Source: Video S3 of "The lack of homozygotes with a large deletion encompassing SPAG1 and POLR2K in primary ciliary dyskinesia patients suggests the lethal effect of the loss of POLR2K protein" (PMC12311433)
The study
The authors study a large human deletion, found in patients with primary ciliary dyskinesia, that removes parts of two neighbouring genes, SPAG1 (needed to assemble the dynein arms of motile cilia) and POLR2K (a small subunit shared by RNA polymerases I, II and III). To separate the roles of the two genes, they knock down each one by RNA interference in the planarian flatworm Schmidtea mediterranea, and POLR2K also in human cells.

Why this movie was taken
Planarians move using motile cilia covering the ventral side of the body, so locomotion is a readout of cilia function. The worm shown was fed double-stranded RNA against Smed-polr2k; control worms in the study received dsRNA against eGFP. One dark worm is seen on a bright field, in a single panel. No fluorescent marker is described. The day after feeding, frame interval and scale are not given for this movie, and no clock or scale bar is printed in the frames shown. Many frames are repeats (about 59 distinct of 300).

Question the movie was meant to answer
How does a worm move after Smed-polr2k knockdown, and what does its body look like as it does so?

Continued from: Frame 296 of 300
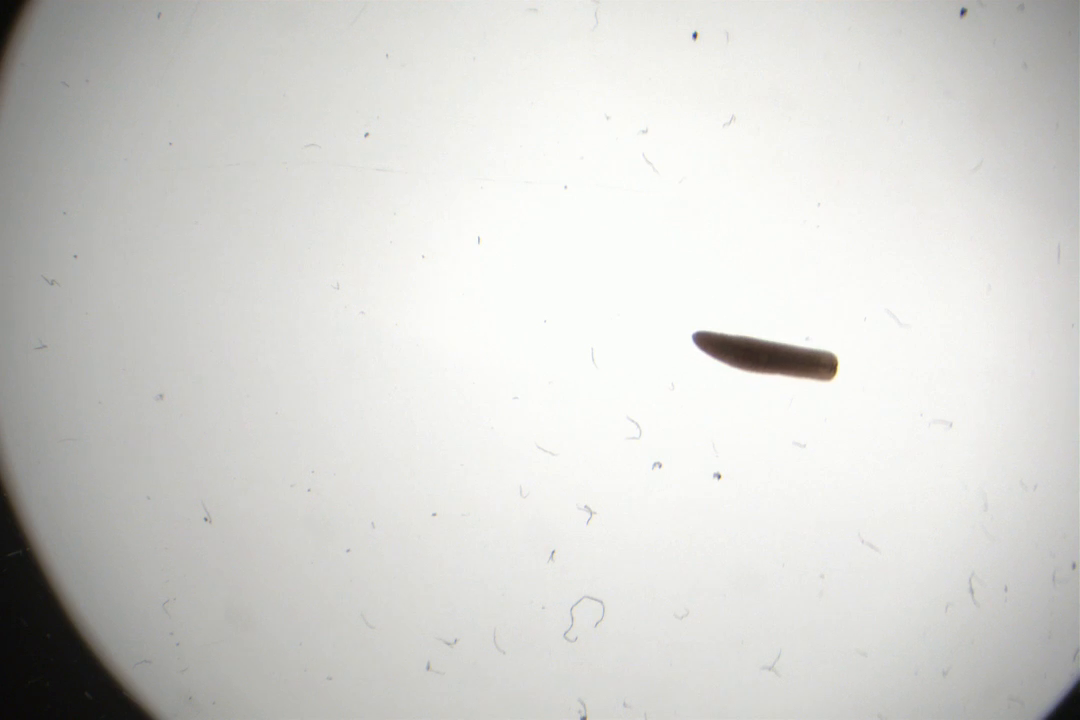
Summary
A planarian glides when the beating cilia of its ventral epidermis push against secreted mucus, while body-wall muscle steers. Dynein arms, assembled with help from SPAG1, drive each ciliary stroke. POLR2K acts further upstream, in transcription by all three RNA polymerases, so its loss could affect many tissues.

After Smed-polr2k knockdown, this worm glided blunt end first for about two body lengths between frames 1 and 296. Head and tail advanced together, and body length varied by only a few percent, so cilia were very probably the motor. After frame 78 its pace per frame dropped by about a quarter and stayed lower to the end. The worm turned gently to one side from about frame 118, straightened onto the new heading by frame 229, and then turned back toward the opposite side, a bend that peaked near frame 276 and was still present at frame 296; longitudinal muscle probably did the steering. The leading end, most likely the head, stayed blunt and pale with a dark tip, and no further tissue loss was visible.

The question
The movie answers the question well for the mode of movement. This worm moves by smooth, directed gliding with turns to both sides and no inching cycle (compare frames 1, 52, 160, 229 and 296), which argues against severe ciliary failure. The companion movies support this, although their treatments are inferred here. One worm, probably the eGFP control, glides in the same way. Another, probably the SPAG1 knockdown, lengthens and shortens by about a tenth in a regular cycle and advances only about a third as many body lengths per frame. Whether speed is normal remains open. Per frame, this worm covers on average about 0.7% of its body length against 0.8% in the probable control, but no clock or scale is printed and each movie shows one worm.

The body stays extended and smooth-sided, with a tapered tail and a blunt, pale head (clearest in frames 160, 229 and 296). The probable control's head is also pale but narrows to a point, and shows no dark mark at its margin. The squared head here therefore fits head regression, but no earlier view of the worm shows that tissue was lost. One worm cannot represent the whole group.

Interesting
First, gliding persists although the head looks abnormal. Tissue renewal may fail before existing cilia do, because dynein arms already in place could outlast new RNA synthesis. I am confident of the gliding but unsure of the cause. Daily tracking of speed and ciliary beat, with staining for neoblasts and dividing cells, would test it.

Second, the dark mark stays at the middle of the front margin through changes of heading, and the probable control lacks it. It could be a lesion, a notch or a fold; paired eyes seem less likely. The inching companion worm can square off its head briefly as it contracts, so blunt shape alone is not proof of tissue loss, but here it lasts throughout a smooth glide. My confidence in the mark's identity is low at this resolution. High-magnification imaging with eye and epidermal markers would identify it.

Third, the front turns first and the rear follows, to one side and then the other, so neuromuscular coordination appears to survive despite the blunt head. I am moderately sure of the turning, but not that the brain is intact. Staining the brain and nerve cords, then testing responses to light and food, would show how much head function remains.

